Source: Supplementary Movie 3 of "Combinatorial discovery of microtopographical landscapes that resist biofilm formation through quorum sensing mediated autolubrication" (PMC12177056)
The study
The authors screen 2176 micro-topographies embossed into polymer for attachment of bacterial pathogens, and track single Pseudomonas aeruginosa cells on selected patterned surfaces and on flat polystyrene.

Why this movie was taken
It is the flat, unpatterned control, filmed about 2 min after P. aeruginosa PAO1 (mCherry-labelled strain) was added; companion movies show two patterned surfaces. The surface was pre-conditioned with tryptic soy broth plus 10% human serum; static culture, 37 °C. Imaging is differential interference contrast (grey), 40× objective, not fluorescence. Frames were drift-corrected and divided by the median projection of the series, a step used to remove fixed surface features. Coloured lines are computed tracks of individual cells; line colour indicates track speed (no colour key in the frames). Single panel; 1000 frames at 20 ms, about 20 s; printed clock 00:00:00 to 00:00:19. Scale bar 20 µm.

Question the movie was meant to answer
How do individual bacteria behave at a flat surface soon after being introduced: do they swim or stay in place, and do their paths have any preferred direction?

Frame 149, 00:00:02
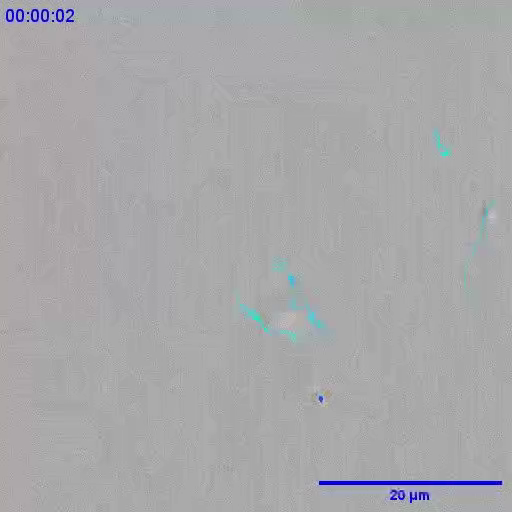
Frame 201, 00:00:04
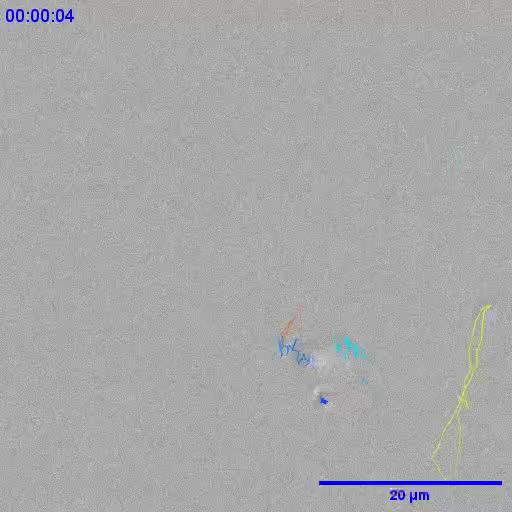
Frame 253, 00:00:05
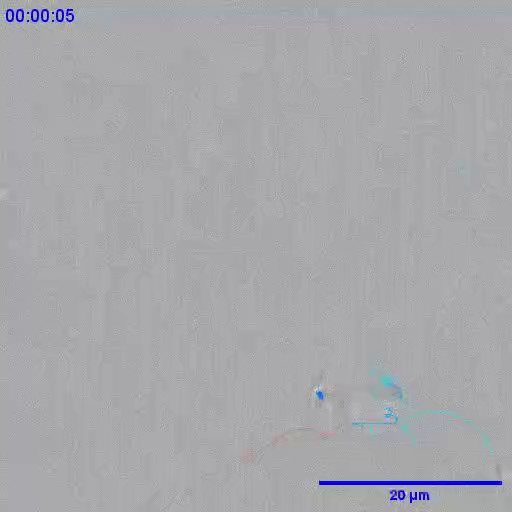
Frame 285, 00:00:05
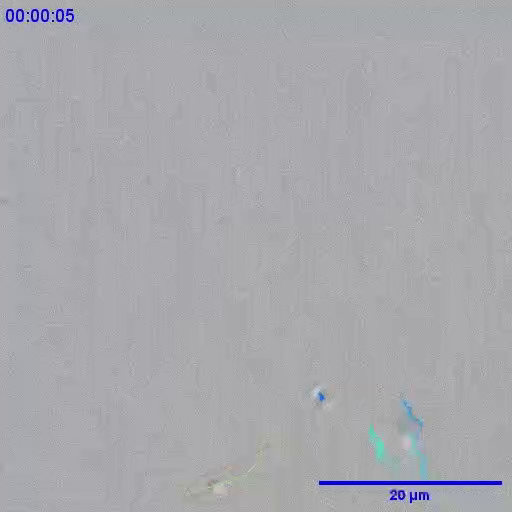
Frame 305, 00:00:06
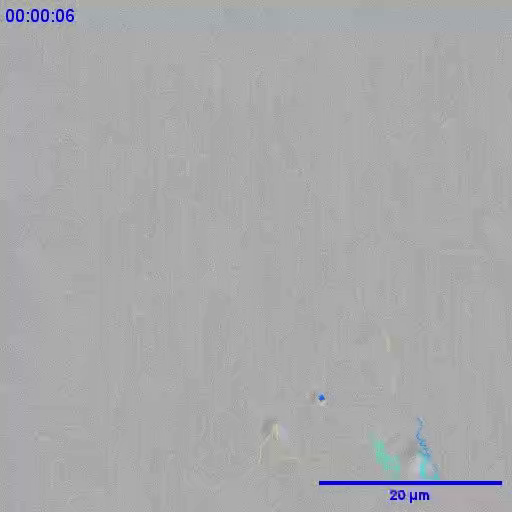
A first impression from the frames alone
Swimmers share a turning sense although they share no axis: most curved runs bend anticlockwise in the image. Seen: taking travel direction from the body positions, the curve down the right edge (about 3 s), the arc rising from lower right (about 5 s), the first leg past the drifting body (about 6 s), the U-turn from the right (about 7.4 s), the sweep toward the left edge (about 8 s), the top-right arc (about 8.5 s) and the U-turn near the lower edge (10-11 s) all bend anticlockwise. The clearest long clockwise run is the 17-18 s loop, and that cell bends anticlockwise after it reverses. Other clockwise legs are mainly cells retracing an anticlockwise path. Established: near a solid wall, the counter-rotation of body and helical flagellum gives circling of one handedness for pushing cells and the other for pulling cells. Inference: the flat wall gives the paths a handedness, not a direction, and the earlier question about a common axis could not detect it. Turning sense may also report motor direction cell by cell, making the clockwise loop a long pulling run. The sample is small, several runs may come from one cell, and the viewing side is not stated.

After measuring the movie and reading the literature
Bacteria near a flat wall mostly curve anticlockwise
In 20 seconds of film, five of six clearly curved swimming paths beside a flat plastic wall bend anticlockwise overall; that is too few to prove a bias, and it fits the known effect of a rotating flagellum near a wall.

The tests that would decide the claim could not be run: opposite wall, labelled flagella, image mirroring and a larger number of cells. The one available test, whether independent episodes share a sign, did not reach significance.

A bacterium driven by one rotating flagellum is turned sideways near a solid wall, because flagellum and body counter-rotate and drag on the wall in opposite directions. Do the curved paths in this flat control show that turning sense?

The individual signs do hold. I followed the bodies, since the coloured lines show past and future path. Of 14 legs, eight turn anticlockwise by more than 45 degrees, two less strongly, two are straight and two are clockwise: the 16-18 s loop (-285 degrees) and one leg of the lower swimmer (-91 degrees). Other step and smoothing settings leave every curved sign unchanged.

Sharing is weaker. The lower swimmer alone supplies five legs. Merging continuous tracks leaves eight episodes, six of them curved, five net anticlockwise: p=0.22, and the mean-curvature interval includes zero. Some episodes may be the same cell coming back. This is a tendency in at most eight episodes of one film, not a population bias.

Within continuous tracks, sign changes at three of five apparent reversals and does not at two, one of which may be a tight turn. A cell that backs along its own arc is what wall hydrodynamics predicts for a reversed rigid flagellum, so those legs should count. Push and pull are not seen.

The 697 movie has one clear free arc, also anticlockwise. In 881, channels set the paths. An automatic tracker missed the known clockwise loop, so its counts cannot support the bias.

The paper draws these paths in Fig. 5c and S7a,c without turning sense, and its direction plot is of orientation only. Its microscope was inverted; seen from below, pushing cells that circle clockwise from the liquid side would look anticlockwise. That fits, but mirroring is not stated.

The effect is already published for this species. PMC5155295 measured signed curvature near glass, described both senses, an asymmetry and the expected clockwise run and counterclockwise reverse, and cites a 14.6 um circle radius; here curved legs have radii of about 9-28 um. Its fastest class, however, is mainly counterclockwise and linear as seen from the medium, so agreement on sign is incomplete.

Verdict: the curved runs and their signs are real; a shared handedness is not shown at this count; the probable cause is known and untested here. What remains new is only the surface. Low interest.

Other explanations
1. Chance in very few cells, no true common sense: about 25%. For: p=0.22 and CI spans zero. Against: long smooth arcs of a radius typical of wall circling. This rival is not excluded.
2. Display or tracking artefact in direction: under 5%. Direction comes from body positions, and signs are stable to settings.
3. Flow or drift: under 5%. For: a large body drifts down-right early. Against: runs in many directions and both turning senses.
4. Some legs are wrapped-flagellum swimming: about 5%; no flagella visible, untested.
5. C1/C2 is a tight turn or flick rather than a reversal: open; if so, sign changes at 3 of 4 reversals.

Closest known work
PMC5155295 (opened, passages) is nearest: P. aeruginosa near glass and host cells, signed curvature, CW and CCW sections, CW-CCW asymmetry, predicted CW run-CCW reverse pattern, cited radius 14.6 um. Same: species, solid surface, alternation, radius. Differs: n=124-245 trajectories per class, versus 8 episodes here; glass and cells, not serum-conditioned polystyrene; its fastest class is mainly low-curvature CCW and linear as seen from the medium, which does not simply match the pushing reading here. Left as new: only the surface, at n=6 curved episodes.
PMC13078776 (opened, passages): E. coli clockwise from above, Caulobacter counterclockwise from the liquid side. 
PMC3909247 (opened, passages): P. aeruginosa 3D swimming; no near-wall handedness in those passages. 
PMC4438609, PMC5711944 (not opened, abstracts): wall slip sets circling sense; push, pull and wrapped modes in P. putida. 
PMC3072661: could not be opened.

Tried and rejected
Nearest-neighbour linking lost fast swimmers. Unguided Viterbi linking jumped to drifting bodies. Spline angles had end hooks, replaced by 3 um chords. The automatic tracker missed the known clockwise loop and made edge-following false tracks in 697 and 881, so it is not evidence for the bias. Counting legs as independent was rejected. Dismissing retraced clockwise legs as uninformative was also rejected.

